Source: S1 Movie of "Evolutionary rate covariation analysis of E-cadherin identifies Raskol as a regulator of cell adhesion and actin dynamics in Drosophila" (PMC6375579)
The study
The authors use RNAi in the Drosophila egg chamber to test candidate genes for roles in cell-cell adhesion and in the collective migration of border cells, a group of 6-8 follicle cells that surrounds two polar cells and travels together towards the oocyte.

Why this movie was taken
It is the control for live imaging of actin in the cluster. The egg chamber was dissected from an adult female kept at 29°C for 1-2 days and filmed in culture medium. Border cells express a control RNAi and Lifeact-GFP, which labels F-actin, both driven by slbo-GAL4. There is a single greyscale panel; brighter means more Lifeact-GFP. Confocal z-stacks of 20 µm (1 µm steps) were taken every 2 min; the movie has 16 frames and covers 30 min. Whether frames are projections is not stated. No scale bar or clock is visible in the frames seen, and the direction of the oocyte is not marked.

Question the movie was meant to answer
How do the shape, actin signal, protrusions and position of a control border cell cluster behave over time?

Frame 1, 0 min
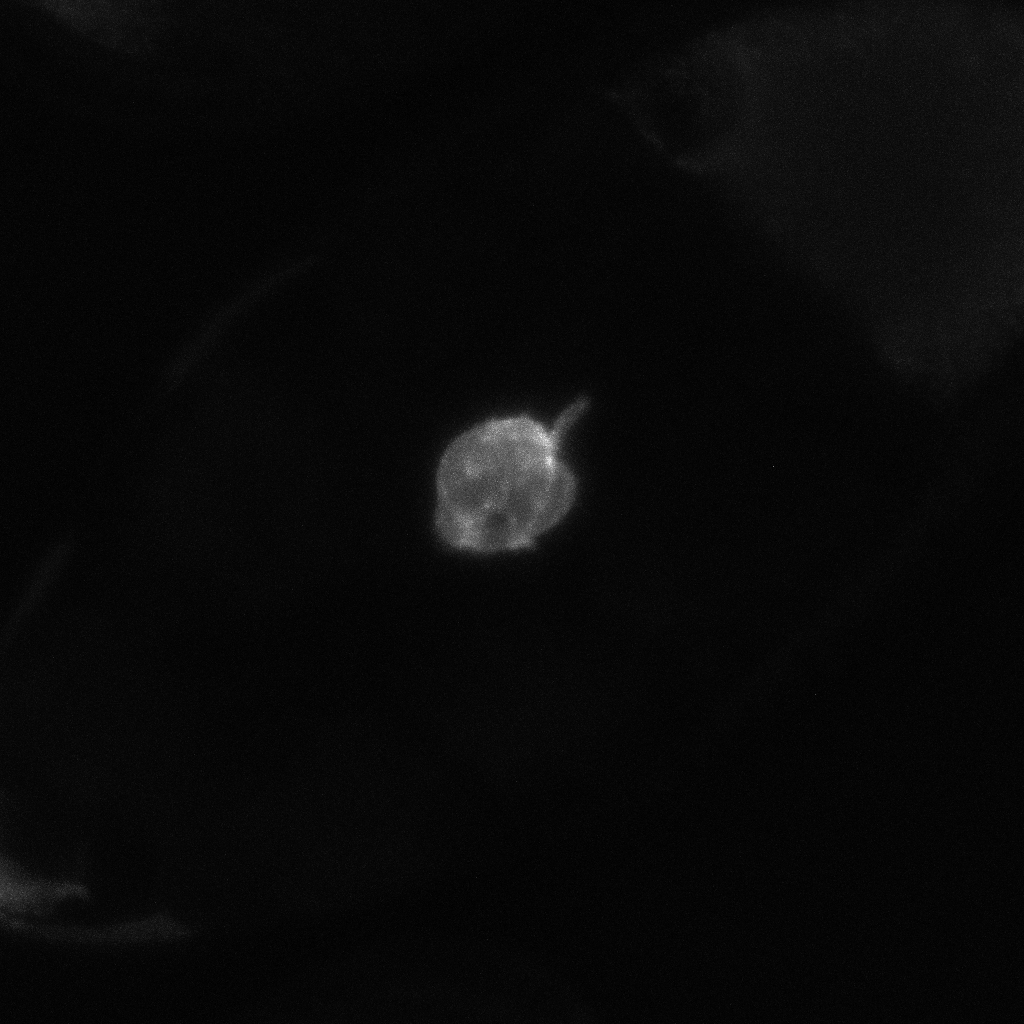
Border cells migrate as a cohesive group: the outer, motile cells carry two polar cells at their core, leave the anterior follicular epithelium, and squeeze between the nurse cells to the oocyte. In earlier work, oocyte-derived ligands acting through the receptors PVR and EGFR raised Rac activity at the front, where actin polymerisation extends a leading protrusion. E-cadherin holds the cells together and gives them grip on nurse cells [PMC7200163], while myosin contraction keeps the cluster compact and helps retract protrusions. This control sets the normal pattern against which adhesion-gene knockdowns can be judged.

The cluster has already detached and sits alone among the unlabelled nurse cells, as a compact, rounded group with one cell bulging from its flank. One cell extends a single slender protrusion, about two-fifths of a cluster diameter long, and Lifeact-GFP is brightest near its base and along the adjoining cell border, so F-actin is concentrated there. The protrusion points toward a large, faintly glowing region that is very probably the yolky oocyte, because a round dark body, probably its nucleus, sits in its near corner; the labelled cells at the opposite end are probably anterior follicle cells. If so, the cluster is polarised forward in mid-migration, with about two and a half cluster diameters still to cross, although one frame cannot show whether the protrusion is growing or the cluster is advancing.

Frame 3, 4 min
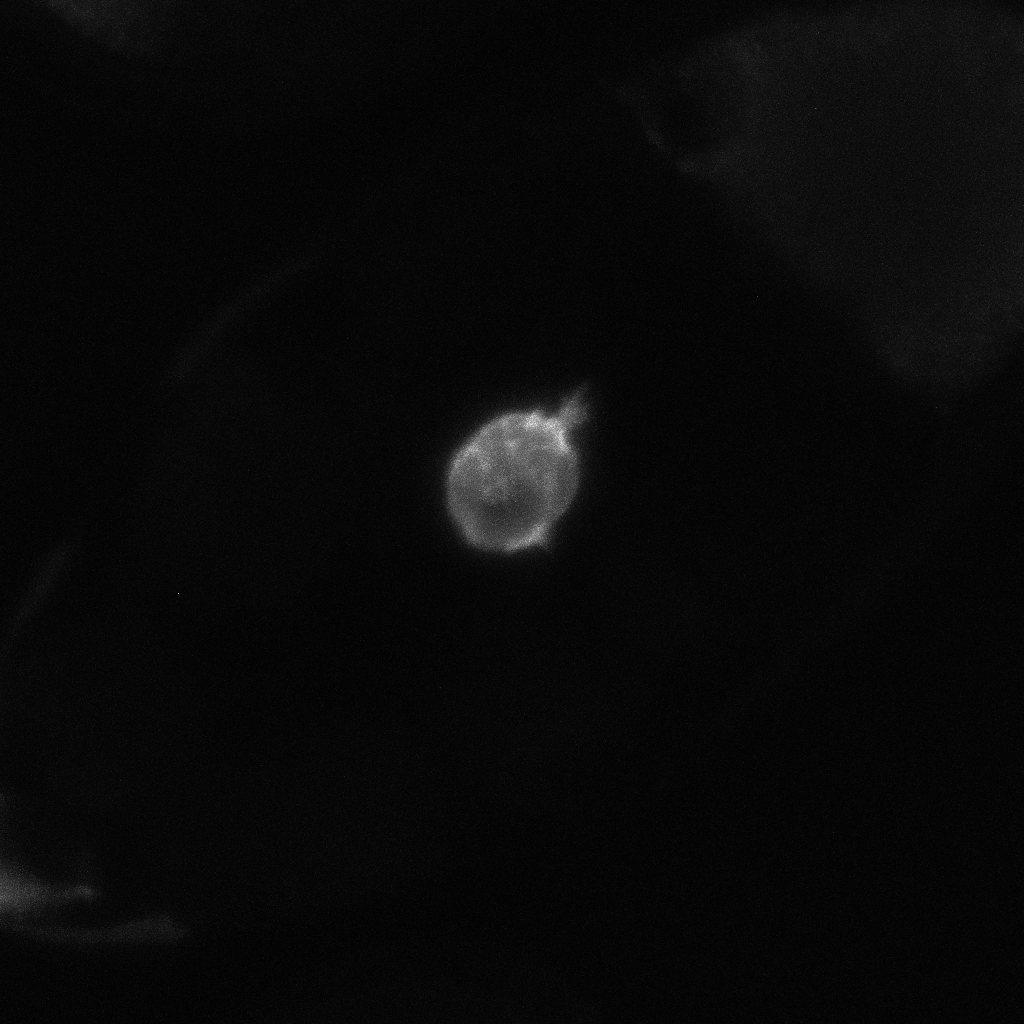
The border cell group advances toward the presumed oocyte while its lead cell remodels the protrusion without extending it much further. The slender process first thickens along its outer half, then becomes a broad, ragged wedge with a thin tip, while its reach toward the oocyte barely changes. The body behind it moves up by a little under a tenth of a cluster diameter, mostly between 2 and 4 min, and the rear comes forward too. The landmarks around it shift only about a quarter as far, so this is probably real migration. A tip that holds its place while the body closes on it fits a protrusion that grips nurse cells and provides traction, though the movie does not report adhesion. Lifeact-GFP stays concentrated at the base and now follows the neighbouring front cortex, so F-actin remains enriched at the leading side. Branched actin assembly downstream of Rac could widen the wedge, perhaps as the cell spreads against nurse cell membranes.

The group also becomes smoother in outline: the bulging flank cell settles into the common contour, and the cortex stands out more clearly. Actomyosin tension with cell-cell adhesion probably draws the cells together, although cells turning within the cluster could contribute. A small actin-rich spike persists on the flank, just behind the middle of the group, perhaps a remaining contact with a nurse cell.

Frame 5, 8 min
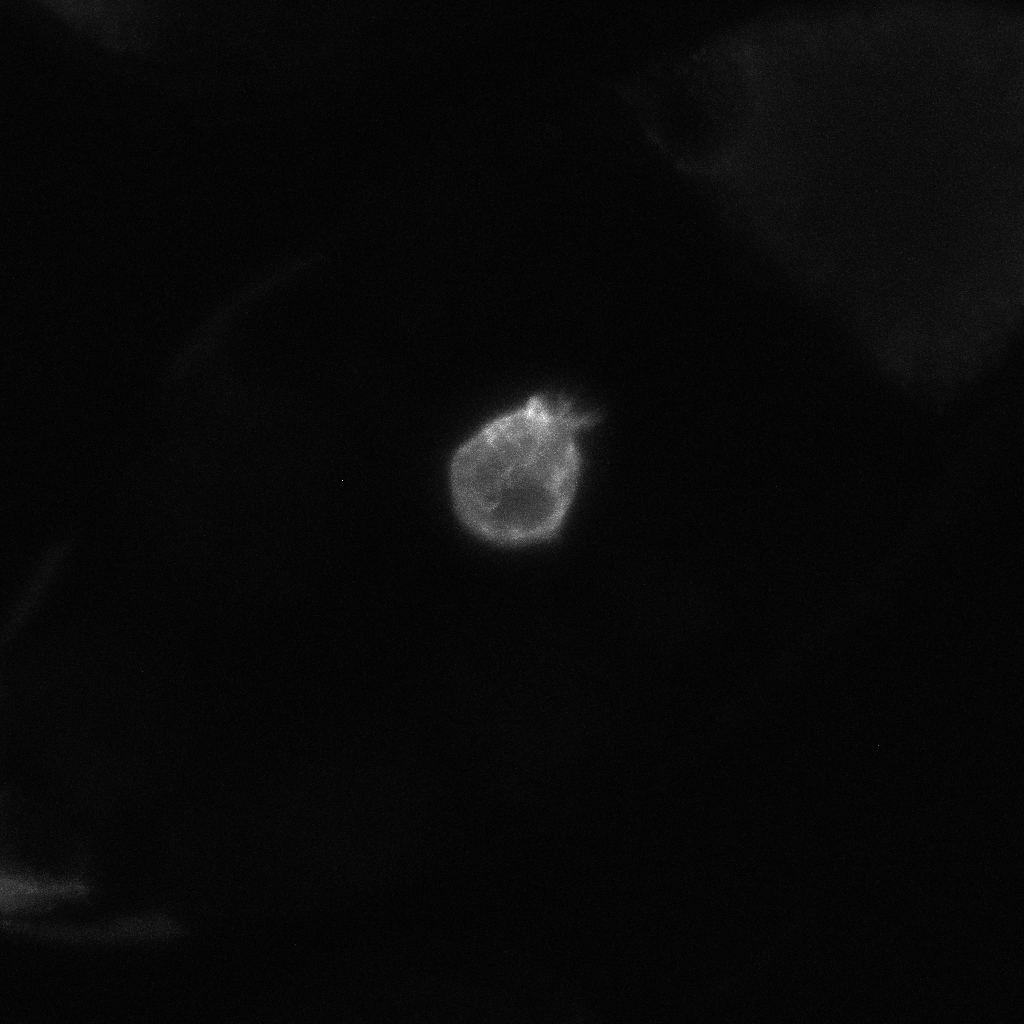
The border cell group closes further on its own protrusion, and the front replaces the single process with several finer ones. By 6 min the ragged wedge is shorter and forked, largely because the body has moved up to it: the front of the body advances while the protrusion's forward reach slips back only slightly. This favours the body being drawn toward a held tip, with some collapse of the wedge, over steady spreading. By 8 min a fan of thin fingers has spread from a broader stretch of the front, one longer and angled to the side, beside a new Lifeact-GFP-rich knob. F-actin is therefore still being built up on the side facing the presumed oocyte, perhaps as the lead cell, or a neighbour joining it, probes between nurse cells.

The flank spike persists at 6 min and is gone by 8 min, leaving only a blunt corner; the cell has probably retracted it, possibly through myosin contraction. The body now tapers forward, and internal cell borders stand out around a dark rounded area toward the rear. This could be the polar cells, which slbo-GAL4 does not drive [PMC7200163], or a nucleus, revealed by slight rotation or a focus change. The group advances by about another twentieth of its diameter, mostly before 6 min, which brings the total since the start to roughly a seventh, clearly more than the tissue has drifted.

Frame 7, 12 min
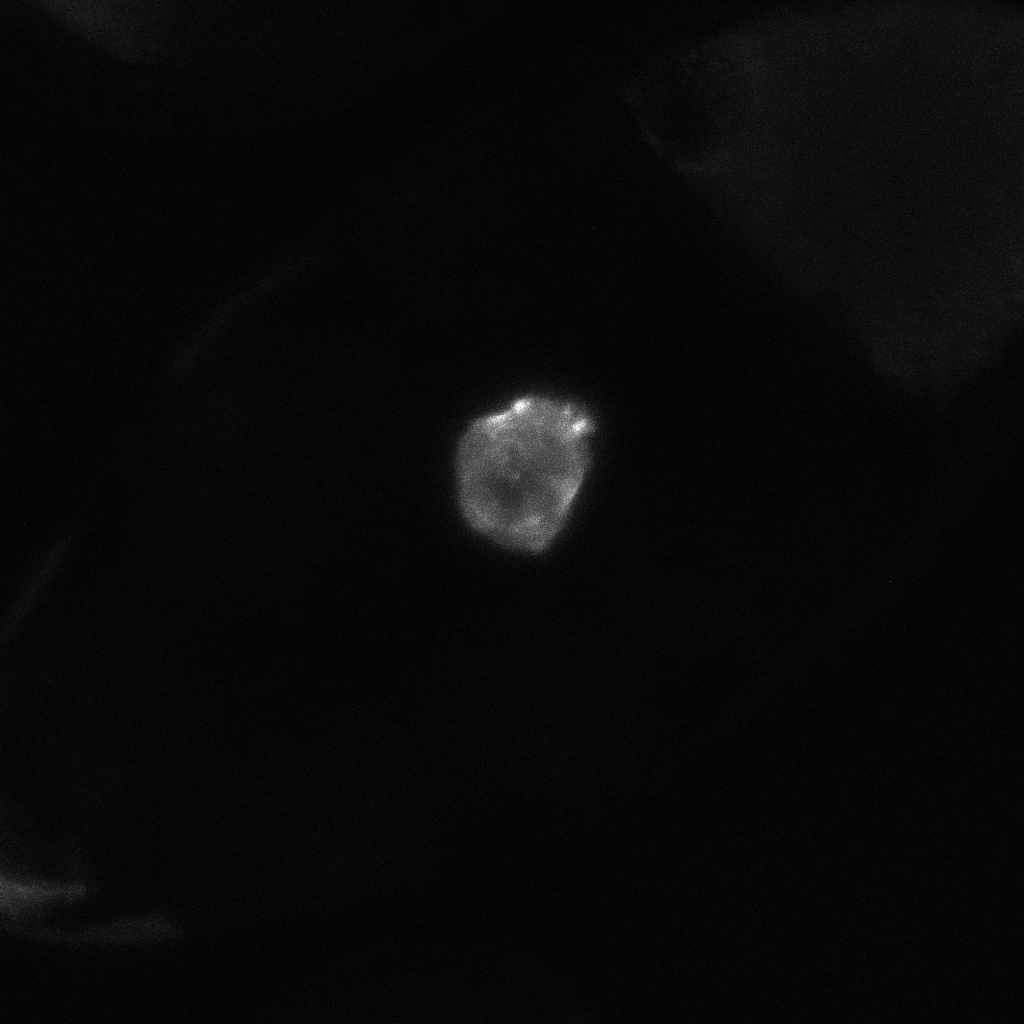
The lead cell withdraws its fan of fingers, and F-actin condenses at the front. The fingers are shorter and fewer by 10 min. By 12 min only stubs remain, with intense Lifeact-GFP foci at their base. A second bright patch marks the other shoulder of the front, where the outline dips slightly, perhaps at a border between two cells. Between these sites a broad, smooth lobe has filled out. Myosin contraction probably compacts actin as the fingers retract, while the cell body bulges into the space at their base, though fresh actin assembly at nurse cell contacts could also make such foci.

The rear, rounded at 10 min, is drawn into a blunt point by 12 min, perhaps a cell still gripping a nurse cell. The large dark area seen at 8 min shrinks and then becomes diffuse, so cells may be shifting or turning within the group, or the focal depth has changed. The group stays cohesive, but its advance slows to a few hundredths of a diameter, close to what tissue drift could give, as the long front protrusions are lost.

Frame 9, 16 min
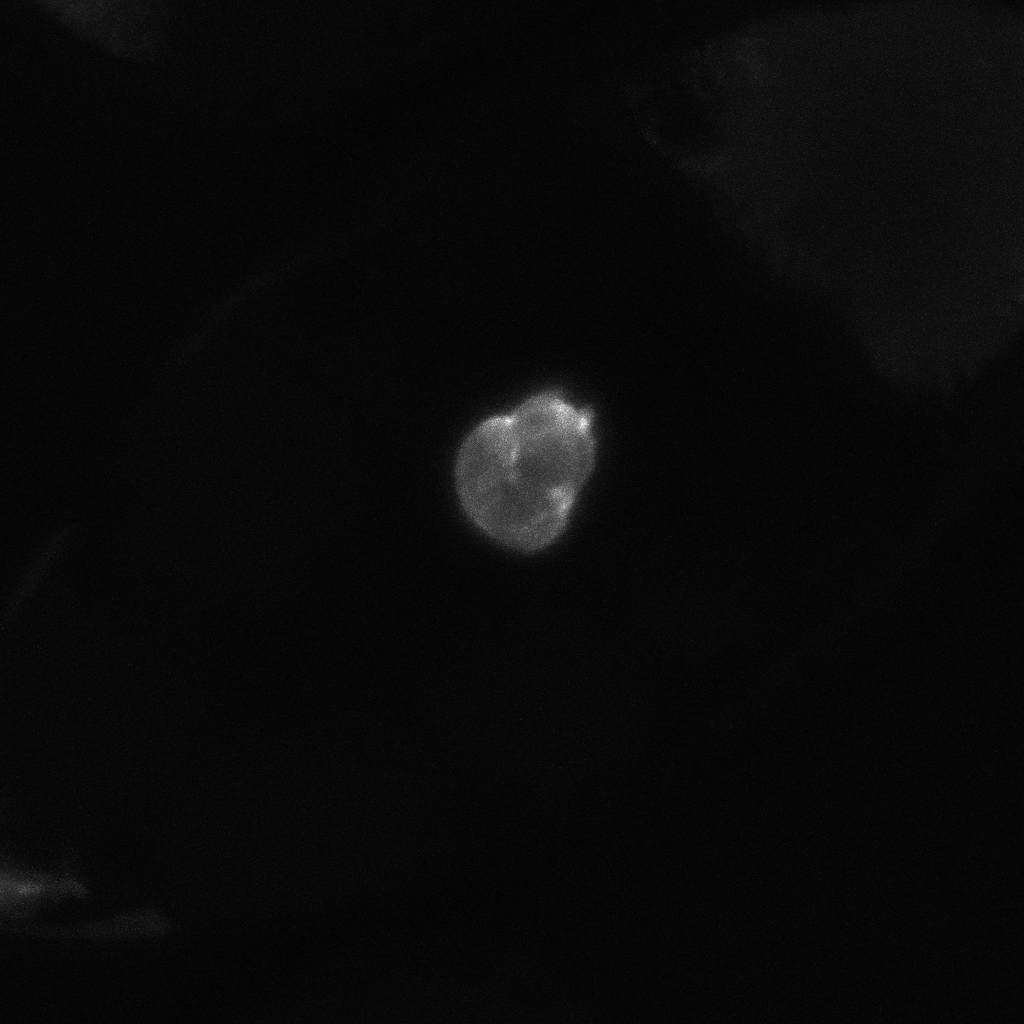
The border cells at the front bulge out as a distinct lobe while the group stays joined. At 14 min the outline is smooth and nearly round. By 16 min a cleft separates the lobe from its neighbour, and a Lifeact-GFP-rich line runs inward from it, supporting the earlier guess of a cell border there. A second actin focus marks a shallow notch on the opposite side of the group, probably another border meeting the surface. Cells may be pushing forward against adhesive junctions, or cortical tension around the group may have eased. Cells turning within the cluster, or a focus change, could also bring these borders into view.

Short fingers still project beside the lobe at 14 min, then collapse to one actin-rich knob, so no long protrusion has replaced the withdrawn fan. The pointed rear rounds up, as if its cell had let go of a nurse cell. The rear keeps its place relative to the presumed oocyte, so the cluster is reshaping rather than advancing.

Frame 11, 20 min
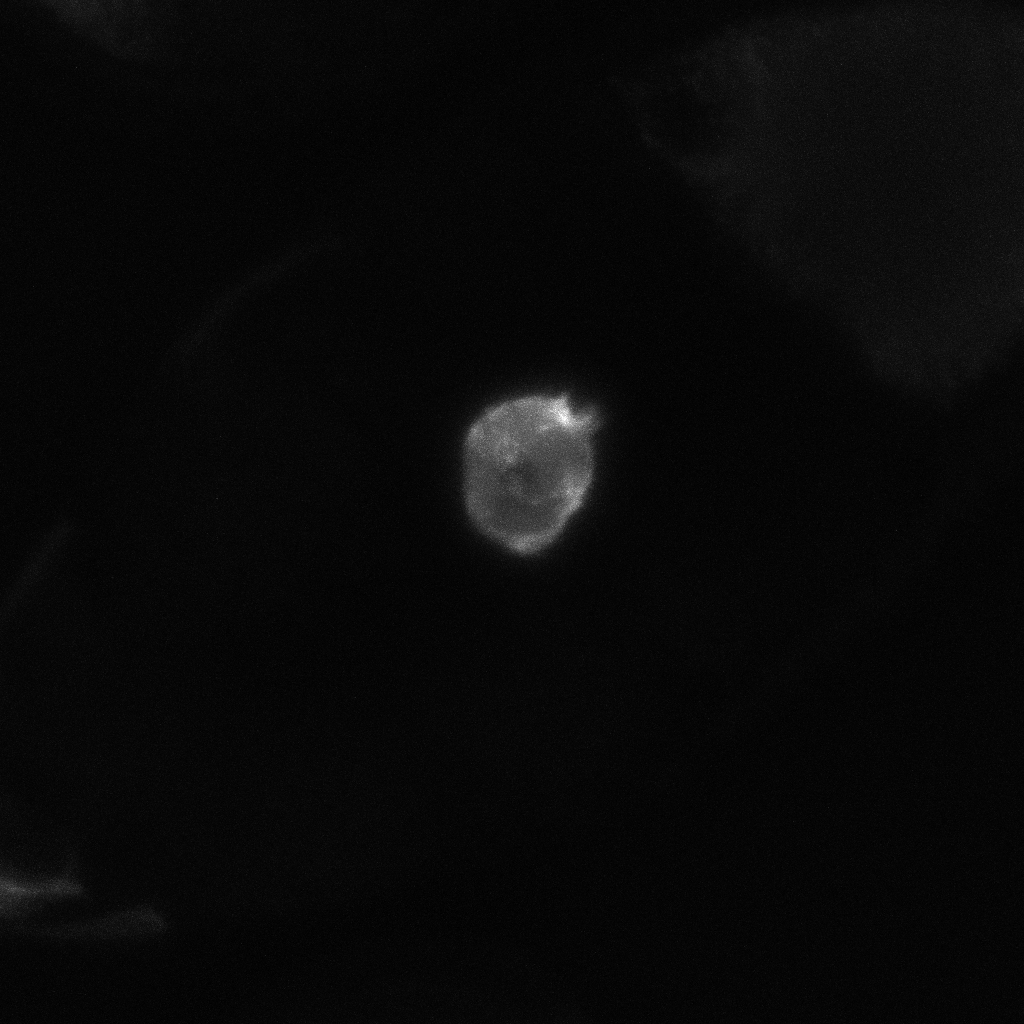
The border cells pull back into one smooth group and begin protruding again from the side facing the presumed oocyte. By 18 min the cleft beside the front lobe has filled in and the inward actin line has faded to a diffuse patch. The cells have probably closed up under cortical tension and adhesion, which suggests the lobe was a passing bulge rather than a cell separating, though rotation could also hide the border.

At the front, the actin-rich knob sprouts a short point by 18 min. By 20 min two stubby prongs flank a notch with the strongest Lifeact-GFP at its base. Actin is probably being rebuilt where the earlier fingers collapsed, perhaps by two neighbouring cells or one forked protrusion, but neither prong reaches far.

The group keeps its width, and by 20 min F-actin brightens at a newly blunt-pointed rear. Myosin could be contracting there, or a cell may be gripping a nurse cell again. The rear holds its place, so the pause in migration continues while the front rebuilds its protrusions.

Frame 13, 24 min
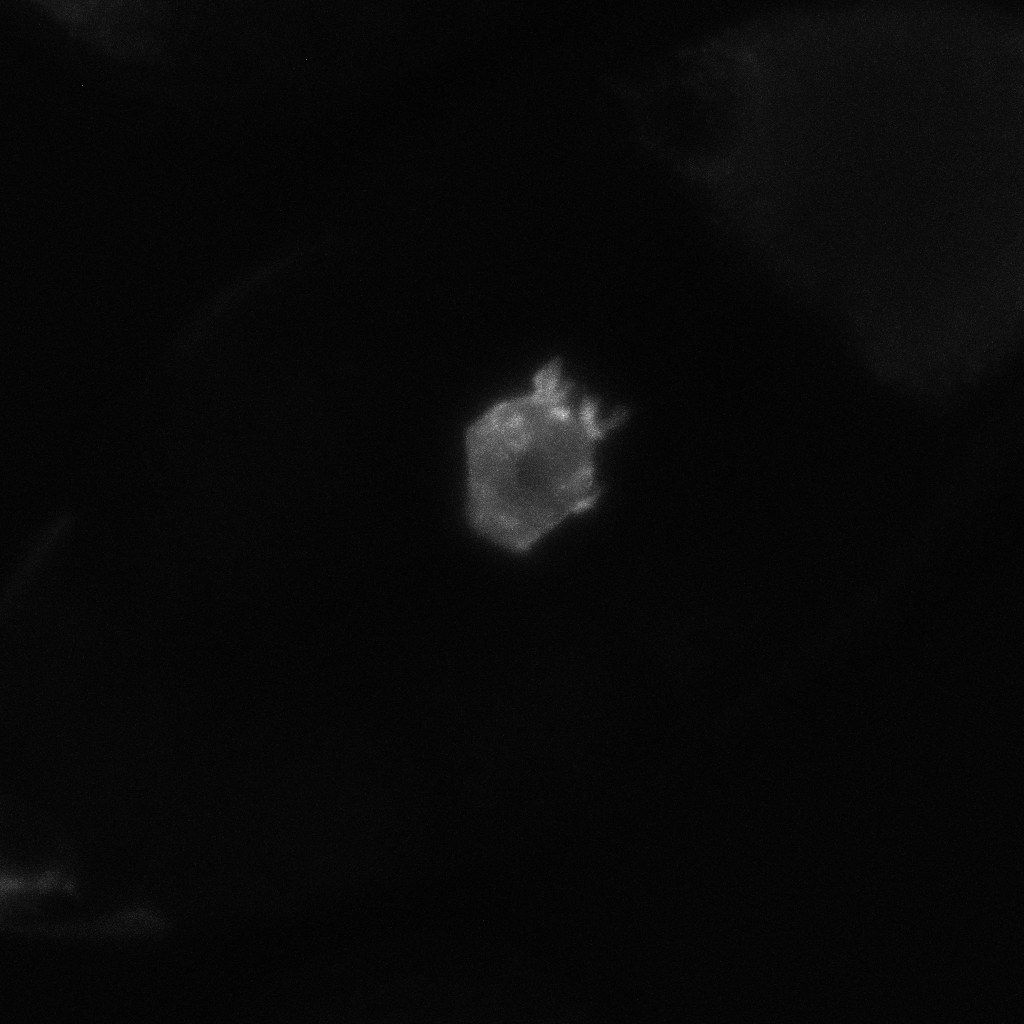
The border cells now build two separate protrusions on the side facing the presumed oocyte. By 22 min the stubby prongs have grown apart, with a clear gap between their bases, which favours two protrusion sites over one forked process, although both could still belong to one cell. By 24 min one is a broad, pointed wedge reaching about a fifth of the cluster's length. The other has split into a short upright finger and a thin, angled one. The intense focus between them at 20 min has broken into smaller foci at the bases, so F-actin is probably being assembled at several sites.

On the side of the group, the actin-rich patch becomes a small spur, so protrusion is front-biased but not confined to the front. The outline turns angular, with straight edges between corners, as if cortical tension were pulling between points held on nurse cells; nurse cells pressing on the group could do the same. The centre of the group creeps forward by about a twentieth of its diameter as the front fills out, but the rear does not follow and the gap to the oocyte hardly closes, so these protrusions have yet to produce clear traction.

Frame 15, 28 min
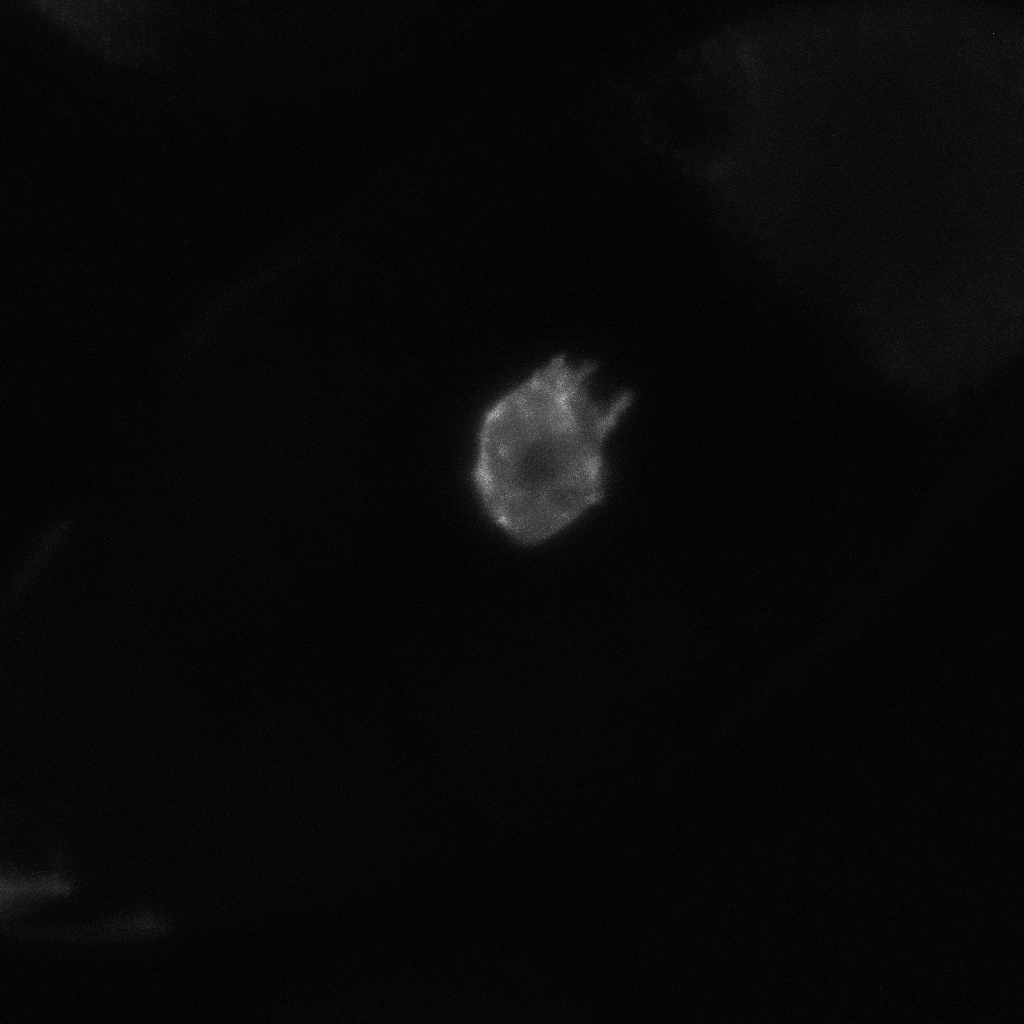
The border cells lengthen and reorganise their front protrusions, and the body begins to follow. By 26 min the wedge breaks into several short, actin-rich prongs, the short upright finger is almost gone, and its angled neighbour has lengthened by about half. By 28 min the cell body has filled in behind the wedge, so the front tapers to two small tips: one reaches no further than before, while the prong beside it has pushed forward by about a tenth of a cluster diameter. The angled finger has become a straight, forward-pointing process whose tip holds its place after 26 min. The bright foci at the bases dim by 28 min, perhaps as actin is dispersed or moves into the processes, though a slight focus change could contribute.

F-actin now marks the flanks and rear cortex in patches, the side spur shrinks to a corner, and the rear rounds up. Myosin contraction with release from nurse cells could do this. The centre and dark middle of the group move toward the presumed oocyte steadily through the interval, by about a fourteenth of a diameter, and the rear comes up mainly after 26 min. This is movement of the whole group rather than of its front alone, and it resumes soon after long forward protrusions reappear, as traction would predict, although rounding or rotation could add to it.

